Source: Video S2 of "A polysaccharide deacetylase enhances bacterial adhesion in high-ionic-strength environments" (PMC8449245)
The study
The authors compare the marine bacterium Hirschia baltica with its freshwater relative Caulobacter crescentus and ask what HfsH, a predicted polysaccharide deacetylase, does to the holdfast, the adhesin made at one cell pole. In H. baltica a stalk at the opposite pole buds off new swarmer cells.

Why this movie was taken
To follow holdfast material over time in living H. baltica lacking hfsH (ΔhfsH). Exponential-phase cells were placed on a soft 0.8% agarose pad in marine broth and covered with a coverslip. Single panel, phase contrast (grey, cells dark) merged with fluorescence. Green is AF488-WGA, a lectin in the pad that binds N-acetylglucosamine in holdfast polysaccharide. Stated timing is one image every 5 min for 12 h; the file has 178 frames, more than that implies, so exact timing is unsure. No clock or scale bar is visible.

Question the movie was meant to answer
Do ΔhfsH cells make lectin-labelled material, where is it, and how does its appearance change as the cells grow?

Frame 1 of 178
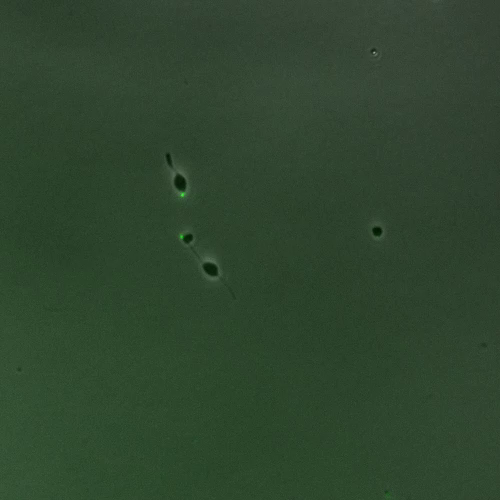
Hirschia baltica divides asymmetrically: a mother cell extends a stalk from one pole and a new swarmer cell grows as a bud at its tip, while the opposite pole secretes the holdfast, a polysaccharide adhesin. The upper cell shows this layout, with an oval body, a narrow bud on a short stalk, and a compact WGA focus at the other pole. Below it, a smaller cell carries a WGA focus on the side away from a thin thread leading to a larger cell, which has another stalk-like extension beyond. A single frame cannot show which of these two is the parent, or whether they are joined or merely touching. A separate round cell has no clear lectin signal.

HfsH is predicted to remove acetyl groups from N-acetylglucosamine in the holdfast. In Caulobacter, such deacetylation helps the polymer hold together and stay anchored to the cell. WGA reports exposed N-acetylglucosamine, not adhesive strength, so the movie tests whether the mutant's material stays a compact polar spot or spreads and detaches.

For now, cells without HfsH evidently still make and export lectin-binding material at a pole, and it is small and close to the cell. Whether it is firmly anchored is not yet known.

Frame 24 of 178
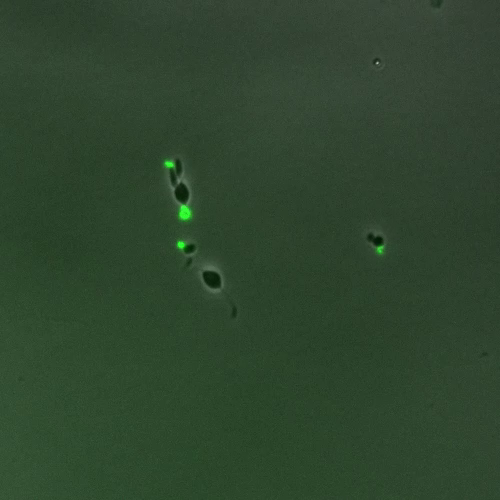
Without HfsH, the cells keep secreting lectin-binding polysaccharide as they grow and bud, and the upper mother pushes hers out as a thread. From the pole opposite the stalk, her WGA focus draws out into a narrow hook by about frame 11. The hook then curls back on itself and fills in, leaving by frame 24 a mass about as wide as the cell, with nearly twenty times the starting signal and slower growth at the end. Continued export at a fixed pole best explains this, with older polymer displaced outward instead of packing into a cap. Weak cohesion could allow that; glare may help close the last gap.

New sites appear too. Her first daughter gains WGA at its outer pole, and a second rod comes to lie beside it, probably the mother's next bud. The round cell gains a focus before budding from roughly the opposite side.

The large lower cell has no focus, but it is probably budding at both ends. Its upper thread lets go of the middle cell, and both threads bend before a dark body appears near each end. No material has visibly detached.

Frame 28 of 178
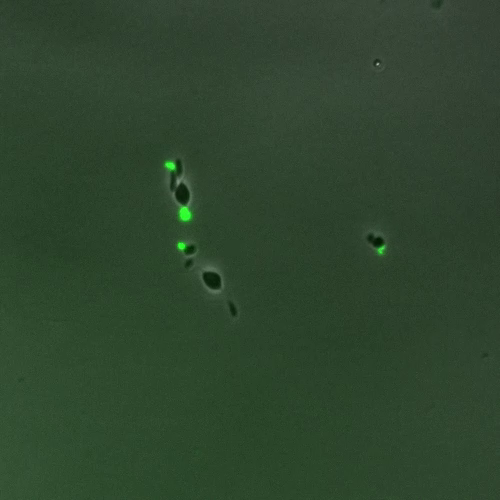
The large lower cell is putting its growth into a bud at the stalk tip. What was a faint, slightly curved thickening becomes a darker, straighter rod, most clearly by the third frame of this interval. That supports the earlier guess of a bud: cytoplasm and new envelope are probably filling it through the thin stalk, although a bud settling into focus would also look darker. The small body on this cell's other side becomes denser and more compact over the same frames, as expected if it is a bud from the second thread, though no connection is clearly visible.

Above, the first daughter's inner end slips past the mother's stalked pole and lies along her shoulder. The daughter has probably separated and is being nudged aside by the growing second bud, or is elongating; its WGA focus stays at its outer pole.

Polysaccharide output now differs between cells. The first daughter's deposit gains about 40% in four frames, while the mother's, which grew fast earlier, gains only about 4%, although clipping of the brightest signal may hide some of hers. None sheds visibly, and the large cell still shows none, so budding does not require a visible holdfast.

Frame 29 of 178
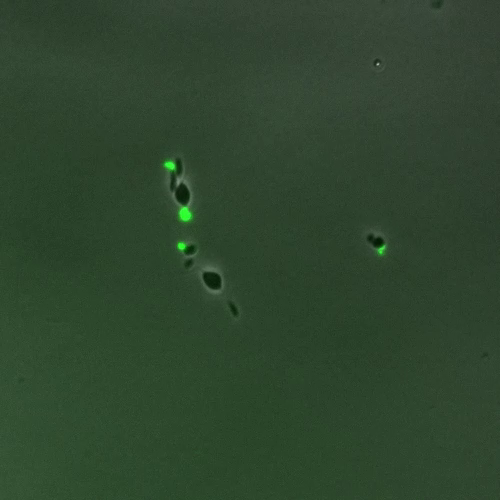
Over this single frame step the system did not visibly change. One frame is short relative to bud growth in these cells. The large lower cell's bud remains a slim, dark rod in line with its stalk; any lengthening or tilt is too small to separate from frame-to-frame variation. The upper mother, her two rod-shaped offspring and the budding round cell also keep their arrangement.

The WGA-labelled masses hold their positions, each still against its own cell: at the mother's pole opposite the stalk, the first daughter's outer pole, the small middle cell and the round cell. The first daughter's deposit gains a little more signal, in line with its recent rise, so export there has probably not stopped; the mother's is unchanged. Material that stays put without HfsH could be anchored, but soft agarose also confines it and nothing is pulling on it, so this does not show that the attachment is strong. The large cell still has no WGA focus.

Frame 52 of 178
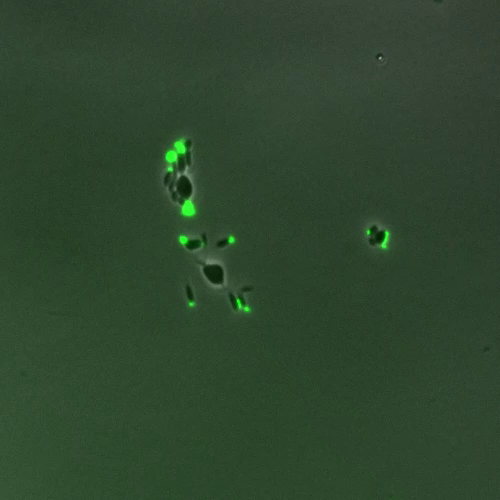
The colony is moving into a second round of reproduction, and most newborn cells make their own WGA-binding material without HfsH. The large cell's stalk-tip bud gains a focus near its far end early, then two more rods appear beside it in turn. Another rod grows at the cell's opposite thread, swings away and acquires a focus at its far pole, so this cell probably buds at both ends, though it still has no focus itself. The small body near the middle cell vanishes as a rod appears across the gap within one frame, probably the same swarmer relocated. In the upper cluster, the second offspring builds a large polar mass, and small bodies beside the mother are probably the first daughter's buds. One of them turns outward and gains a focus at its free pole.

Some material again takes the form of strands. The round cell's deposit lengthens along its flank to more than twice its earlier length at nearly constant width. Between the lower sibling rods, the first bud's single focus stretches into a streak just before the second sibling's own focus appears, so merging did not create that streak. Continued export into a poorly cohesive strand could explain both, with crowding shaping it. No mass is clearly free of cells.

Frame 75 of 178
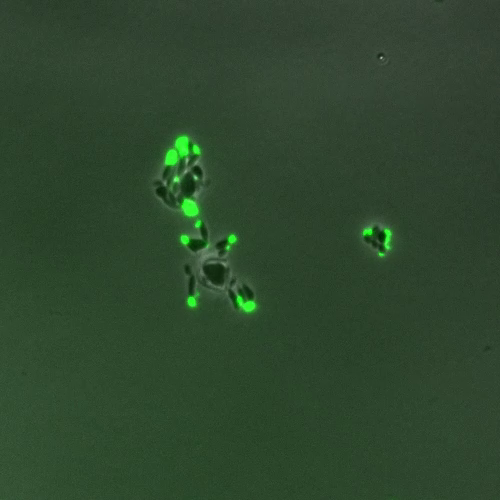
The daughters are becoming mothers. The rod that swung away from the large cell, now the lone lower rod, forms a small body at the pole opposite its WGA focus, keeping holdfast and budding poles apart without HfsH. Beside the rod across the gap, another small body appears and gains its own focus next to that rod's deposit; its parent is unclear. The middle cell's bud elongates and gains a WGA focus at its outer pole, while a faint WGA spot also sits at the middle cell's budding end, so separation may not be absolute. In the upper cluster a third outer rod also gains a focus.

Among the lower siblings, the third rod swings into line early and its outer end meets a growing WGA mass. That mass joins the existing streak by about frame 60, so neighbouring deposits do merge once they enlarge. At the end, the lone rod's rounded deposit puts out a narrow prong, perhaps fresh polymer leaving the pole in a new direction.

The large cell still has no focus. Its upper extension lengthens along its flank, and later curved bands surround the body. These may be an extension or bud looping around it, or loosened envelope, perhaps from stress; phase halo blurs the distinction. No WGA-labelled mass has clearly detached.

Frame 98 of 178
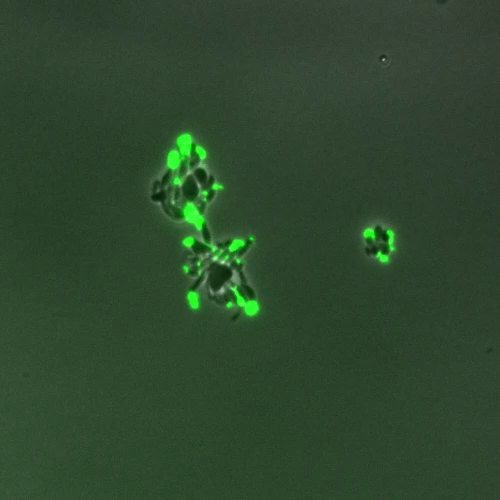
The colony now makes offspring faster because several generations bud at once. Small rods accumulate around the large cell, first beside its neighbours and then packed along its upper edge; many carry small WGA foci, so newborn ΔhfsH cells keep exporting polysaccharide. Their parents cannot be assigned in this crowd, and no focus can be assigned to the large cell itself. Its surrounding bands become discontinuous as rods emerge, favouring buds or extensions over loosened envelope, though one curved band remains.

The upper mother's mass and the focus on the middle cell's offspring approach, touch and fuse by mid-interval, another clear case of neighbouring deposits merging. Elsewhere material lengthens before it thickens. The lone lower rod's prong widens until the deposit becomes one long mass, about 65% larger in area. A strand extends inward from the lower siblings, and a new dot beside the upper mother draws out into a thin streak pointing away from the cells. The outward streak has no neighbours to squeeze it, so export of a poorly cohesive polymer fits better there than crowding, although closely spaced new foci remain possible for the inner strand. None clearly detaches.

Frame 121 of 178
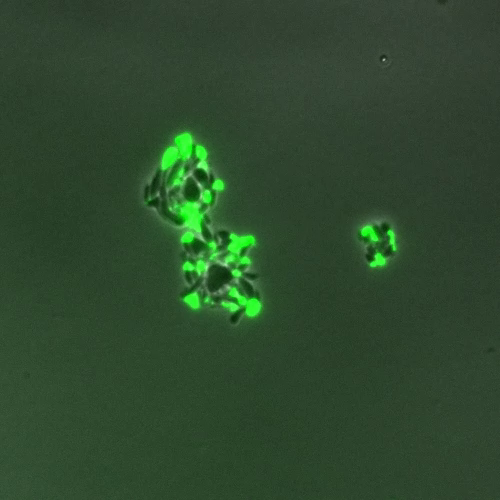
The ΔhfsH colony now adds polysaccharide at many poles at once, and neighbouring deposits coalesce. Above the large cell, a large focus and the small one at the adjacent tip join early in the interval, then broaden into an angular mass. Scattered small foci nearby become fewer and larger, probably through continued export plus merging. A focus also appears against the large cell's flank midway, but it could belong to a newborn's pole. New rods project beside the cell as it stays about the same size, consistent with growth going into offspring.

Beside the upper mother, the outward streak keeps its length while its width nearly doubles, until it looks like a compact focus. A strand that later fills in is the sequence her own deposit followed, so a round outline here does not mean the polymer was laid down as a tight cap. Near the lower siblings, a separate small focus lengthens into a curved streak and reaches the main deposit, forming its side branch. The mass between the clusters widens, and a dimmer patch forms near an upper outer focus; crowding, merging or defocus could contribute to both. The separate microcolony also gains WGA signal at its edges. No mass clearly detaches.

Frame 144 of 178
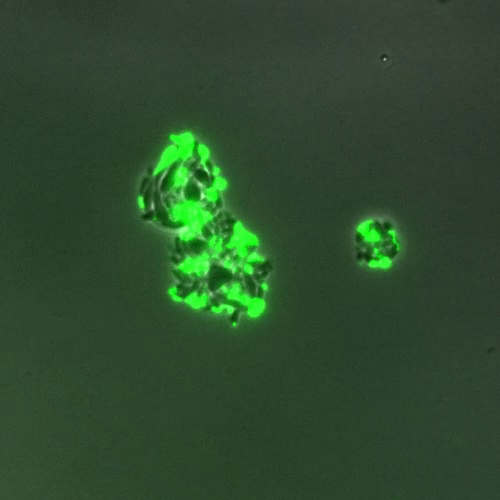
The ΔhfsH colony has moved from separate polar foci toward shared deposits, as continued export fills the spaces between crowded cells. On the upper cluster, the two largest outer masses join early and then form one angular sheet along the neighbouring rods. Beside the large cell, two foci merge by mid-interval into a broad, mottled patch. That patch suggests polymer spreading around cells, which weak cohesion without HfsH could allow, although squeezing by growth, stacked cells or glare could also produce it. One large mass at the lower edge stays round, so spreading is not uniform.

Newborns still start compact deposits: a rod projecting from the lower edge gains a tiny focus at its free tip, and outer rods beside the upper cluster gain one too. New small cells fill the gap between the clusters and round out the separate microcolony, while the large cell changes little. WGA-labelled material stays with the cells, but confinement still prevents any test of anchoring.

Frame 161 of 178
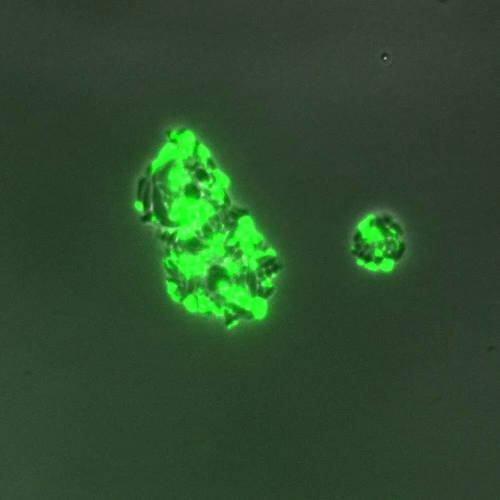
The ΔhfsH colony is still growing and exporting polysaccharide, and deposits that began at separate poles are now becoming a nearly continuous matrix between cells. Along the lower edge, neighbouring WGA foci broaden into an almost unbroken rim. On the upper cluster's outer flank two foci fuse, while the inner masses spread gradually over nearby cells. Continued export and merging explain most of this; poor cohesion without HfsH could help, but stacked cells and glare would also make the gaps look filled.

New cells keep pushing outward, with dark rods bulging from the gap between clusters and from the flank beyond the large cell. In the separate microcolony, cells now lie outside WGA material that earlier marked the edge, so growth probably buries older deposits. The projecting lower rod gains neighbours, and its tip focus becomes a short streak, through spreading or added foci.

The large cell's outline varies with focus and overlying material, so its apparent shrinkage is not reliable. No mass clearly detaches.

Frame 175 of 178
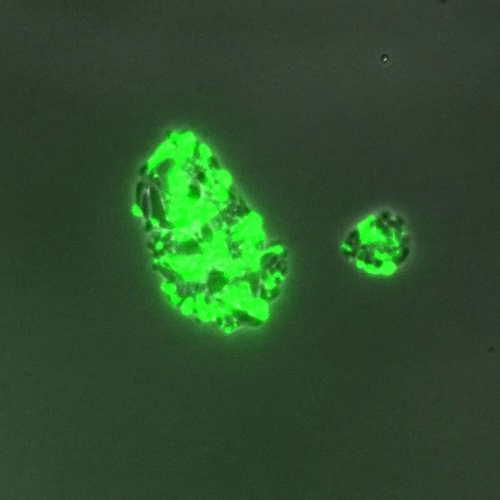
The ΔhfsH colony keeps growing mainly at its edges, while exported polysaccharide fills more of its interior. Cells pack the notch between the two clusters on the large cell's side, where a WGA focus appears, and rods on the opposite flank bulge farther out with a lengthening band of WGA along their upper margin. The separate microcolony loses its round outline as cells extend from one side carrying a short WGA streak, so younger peripheral cells are probably still secreting.

Inside, gaps between deposits narrow gradually, consistent with export and merging, though stacked cells and glare could add to this. Deposits do not all spread: one on the upper cluster's outer flank swells into a rounded mass, and the lower rod's streak gives way to small, compact foci among new cells. That makes neighbouring foci a likelier explanation for the streak than lasting spread. No mass clearly detaches, but crowding in the agarose cannot reveal whether anchoring is weak.

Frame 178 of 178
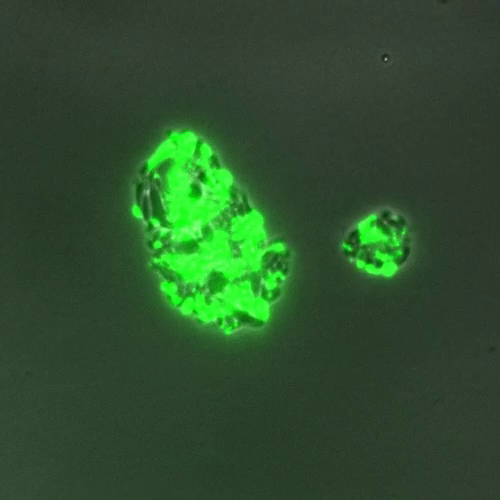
The ΔhfsH colony is still growing at its edges and adding polysaccharide without slowing. Over these three frame steps, rods in the notch between the clusters fill slightly farther outward, and the cells on the flank beyond the large cell edge out a little under their WGA-lined upper margin. Colony area rises by roughly 4% and WGA-labelled area by about 5%, the same pace as over the preceding dozen frames, so peripheral cells are probably still dividing and secreting. The merged masses and the rounded deposit on the upper cluster's flank stay in place, but much of the interior is too bright to show whether more polymer is being added there.

Across the movie, cells without HfsH make abundant lectin-binding material. It starts as polar dots; several of these draw out into strands that curl or thicken into masses, and neighbouring masses merge as the colony crowds. Strands are what weak cohesion would be expected to produce. No mass visibly detaches, but the agarose confines the cells without pulling on them, so anchoring needs a rinsing or flow test.

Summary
*Hirschia baltica* reproduces by growing buds through a stalk at one cell pole, while the other pole exports holdfast polysaccharide. Without HfsH, both processes continued. Times assume 5 min per frame; if the file instead spans 12 h, each frame is about 4 min and all times shrink by a fifth. Small WGA foci marked two founder cells at the start. Within an hour (frame 11) the upper mother's focus had drawn out into a hooked thread, which curled and filled in to a mass about as wide as the cell by frame 24 (2 h). The round cell's deposit lengthened along its flank. Daughters' buds were visible by about frame 75 (6 h). By frame 98 (8 h), many newborns carried foci and some neighbouring deposits had fused. By frame 144 (12 h), deposits formed sheets and patches between crowded cells. By frame 178 (nearly 15 h), the two main clusters formed one colony with a nearly continuous matrix through much of its interior and fresh foci at its edge. The separate microcolony followed a similar course.

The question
These cells, if they are ΔhfsH as matched, clearly make lectin-labelled material. It begins as compact foci, mostly at the pole opposite the stalk or bud. Several foci then lengthen into strands (frames 3 to 13, 29 to 52, 84 to 94), thicken, and merge (frames 98, 144 and 178). Export and merging explain the increase; the strands point to a polymer that does not hold together as a cap. In the companion wild-type movie, founder deposits stay as polar caps over a similar number of frames, without such threads. Caulobacter lacking HfsH sheds faint holdfast fibres under flow (PMC5362036), which fits. Display settings differ between movies, and loss of deacetylation could itself raise WGA binding, so brightness cannot be compared as amount. No mass visibly detached here, but agarose confines cells without pulling on them. In a flow-chamber movie that supplement order suggests is the same mutant, deposits lengthen and at least one stays on the glass after its cell leaves, so weak anchoring is plausible though not shown by this movie.

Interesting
1. Many foci face outward (frames 29 and 98). Wild-type founders start the same way, so budding geometry probably sets this; but in two of three wild-type colonies the deposits become enclosed by cells, whereas the mutant's main colony still has them at its edge in proportion at frame 121. Fairly sure of the early pattern, less of the difference or its cause. Test: label poles and track lineages in both strains.

2. The large cell apparently budded from both ends: each thread had a dark body near its end by frame 24, and more rods followed at both. It had no focus of its own visible through frame 75. Reproduction may not require a visible holdfast, or this cell may be aberrant. Fairly sure the focus is absent early; moderately sure of two-ended budding. Test: use a membrane dye, higher resolution and division-protein markers, and survey many cells.

3. The upper mother's deposit gained signal nearly twentyfold by frame 24, then only about 4% by frame 28, while her daughter's rose about 40% in those same four frames. Export may come in a burst tied to cell age. Low confidence, because lectin binding, saturation or glare could mimic this. Test: quantify unsaturated signal in aligned lineages, using sequential pulses of differently coloured WGA.

